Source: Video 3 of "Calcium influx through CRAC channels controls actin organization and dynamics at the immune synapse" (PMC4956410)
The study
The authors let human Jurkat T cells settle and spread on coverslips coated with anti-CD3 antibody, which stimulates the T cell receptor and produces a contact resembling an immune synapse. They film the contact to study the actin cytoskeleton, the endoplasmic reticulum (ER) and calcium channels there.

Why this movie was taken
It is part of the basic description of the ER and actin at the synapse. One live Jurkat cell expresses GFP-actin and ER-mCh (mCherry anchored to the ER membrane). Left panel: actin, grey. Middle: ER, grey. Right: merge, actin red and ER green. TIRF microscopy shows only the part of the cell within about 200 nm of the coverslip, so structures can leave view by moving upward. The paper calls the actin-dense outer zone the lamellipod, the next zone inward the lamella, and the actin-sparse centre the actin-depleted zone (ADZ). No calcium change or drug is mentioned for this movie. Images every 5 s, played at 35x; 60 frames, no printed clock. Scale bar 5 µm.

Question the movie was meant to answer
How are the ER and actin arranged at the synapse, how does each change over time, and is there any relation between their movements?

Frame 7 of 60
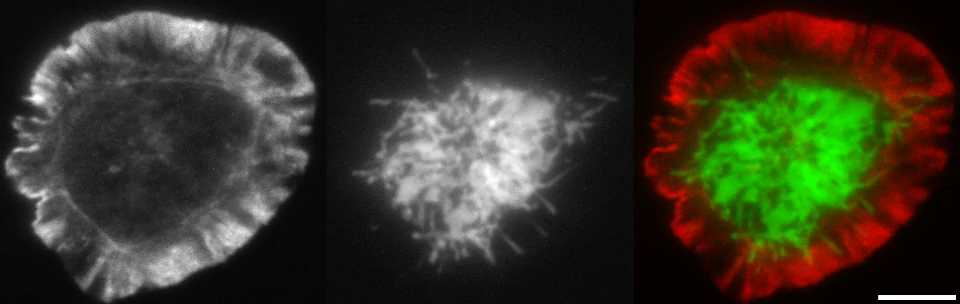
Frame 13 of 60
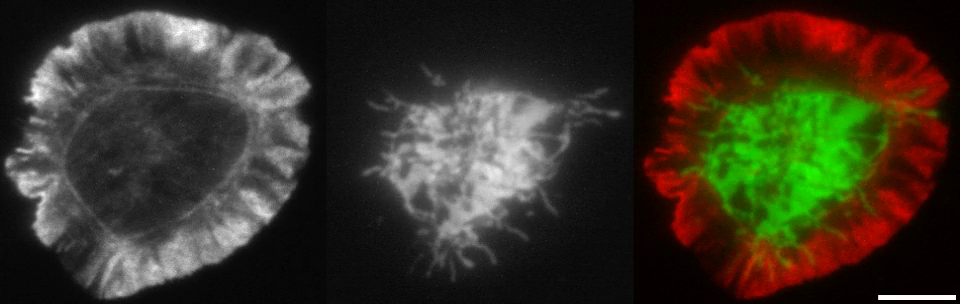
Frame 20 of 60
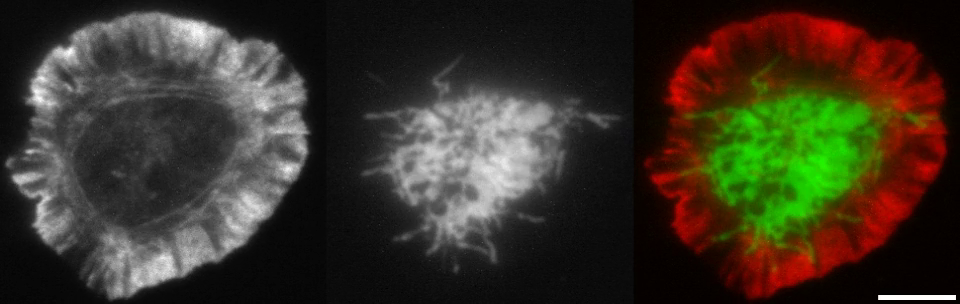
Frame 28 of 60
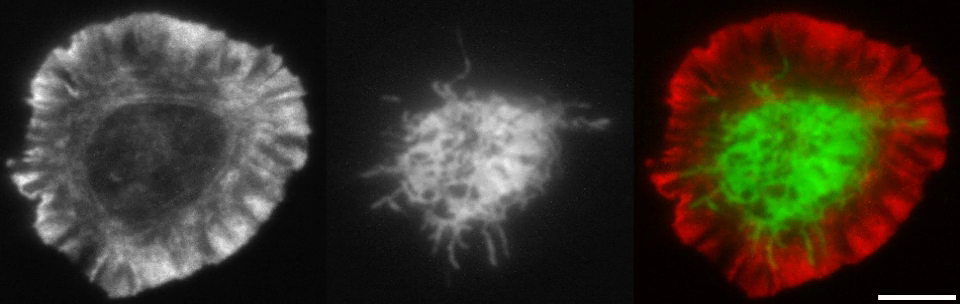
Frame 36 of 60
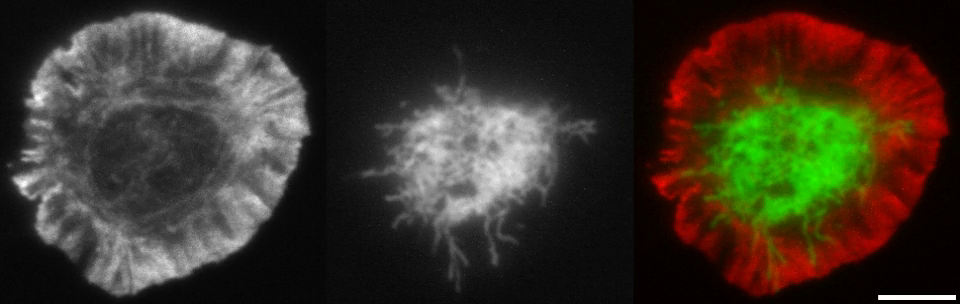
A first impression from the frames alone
The main ER exit stays at the vertex where actin arcs converge, and both move inward together. In early frames (about 4-7) the arcs and a wedge of lamellipod actin meet at a corner of the ADZ, and an ER bundle leaves the mat through that corner. In frames 54-60 arcs and radial ribs meet at a bright node about 2-2.5 µm further inward, and the base of the long paired tubules again lies at it, by eye. In intermediate frames the bundle stays in the same convergent sector, although the node is less distinct. Arcs elsewhere seem to confine the bulk ER, so a vertex may be a gate: filaments there run radially rather than across the tubules. Alternatively, a bundle of microtubules carrying ER could split or pin the arcs and so create the vertex, which would reverse the usual reading of actin shaping ER. The notes mention the node but not its link to the ER exit. Positions are seen; the gate and causal direction are inference.

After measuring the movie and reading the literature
ER exit and actin node move separately
In the one T cell filmed, a bundle of ER tubules keeps leaving near a corner of the actin ring, but the bright late actin node forms further out and flows inward towards a nearly stationary ER exit, so the two do not travel together.

The ER of a spreading T cell forms a central mat inside a ring of actin, and tubules leave it to cross the ring. The first reader saw a large bundle leave at a corner where actin arcs meet, saw a similar arrangement at the end, and inferred that exit and corner travel inward together, perhaps because the corner is a gate. The tests of cause (labelled or depolymerised microtubules, myosin inhibition, many cells) cannot be run here, so the gate and its reverse remain untested. What can be tested is whether exit and vertex move together in this one cell.

The coincidence at the two ends is visible. Bundle and corner are closer than random positions in the sector would be, most of all early: within 5 degrees in 13 of the first 20 frames, but in only 5 of the next 40.

The frames between do not support travel together. The late node, the one such event, can be followed back to frame 41, where it lies 8.9 µm from the centre. It flows inward at 33.5 nm/s, close to the paper's 36 nm/s for lamellar actin. Meanwhile the ER edge creeps inward at about 5 nm/s and the tubule tips grow outward. The node reaches the ER base only in the last few frames; it is not the early corner carried inward. Over 60 frames corner and bundle directions are uncorrelated (r 0.13), while an artificially locked bundle gives 0.92. One stretch went the other way: r 0.84 in frames 21-40. There the corner changes by 26 degrees, mostly in one jump, and the bundle by 3.5; detrending removes the correlation.

It is also not the main exit for most of the movie: it is the largest in 21 of 60 frames, against 32 for a tubule at the bottom. Actin at the exit is no more radial than elsewhere.

One fragment survives. In frames 1-20 ER crossings favour the more curved parts of the border (rho 0.62, and 0.59 without this sector). It fades by frames 41-60 and is not seen in the one other testable movie, a rounder and weaker case.

The simplest account is the paper's own: ER extends along radial routes, probably microtubules, while actin flows centripetally past them. The paper does not box or plot this corner or node, and searches found no report of ER exits at arc vertices.

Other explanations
1. Gate: arc vertices let ER out because filaments there run radially. About 8%. For: early curvature association, early closeness in 13 of 20 frames. Against: radiality not raised, association gone after frame 20, top tubule leaves across tangential arcs at about 250 degrees, not seen in Video 9.
2. ER/microtubule bundle pins or splits the arcs and makes the vertex. About 12%. For: bundle steadier than the corner, which later moves towards it; bundle-leading lag +0.66, but not significant (p 0.15). Against: the late node starts at 8.9 µm and flows freely to the ER base; no such node was noticed at the 78-degree exit, by eye. Untestable without a microtubule label.
3. Display, bleed-through or registration artefact. Under 5%: panels register and node and ER tips move in opposite directions.

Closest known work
PMC4956410 (source, opened) is nearest: same cell; ER extension on microtubules opposed by lamellar actin flow covers each component. Left over: exits were not compared with arc geometry, and the early curvature association (one cell, 20 frames) is not reported in what I read. PMC5560663 (opened by keyword): actomyosin arcs in primary T cells, no hits for vertices, nodes or ER. PMC9142150 (opened by keyword): contractile arcs in B cells; hits only in references. PMC6225807 (abstract only): model of microtubule and actin coordination in growth cones. PMC6171965 (abstract only): simulated actin asters, a possible analogue of the node. Seven searches found no report of ER leaving at arc vertices.

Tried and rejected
Threshold segmentation leaked into the dark lamella. First path-traced border jumped between arcs; replaced by a time-constrained one, which can still choose between nested arcs late. Orientation-convergence detector locked on to the ADZ rim; the bright-spot/exit pair of that run gave 15 degrees separation and r -0.43, but its exit detector was noisy. Two scripts failed and were rerun. Rotation tests use one cell and are not corrected for several measures; split and lagged correlations are post hoc. Corner was sought only inside a chosen sector.

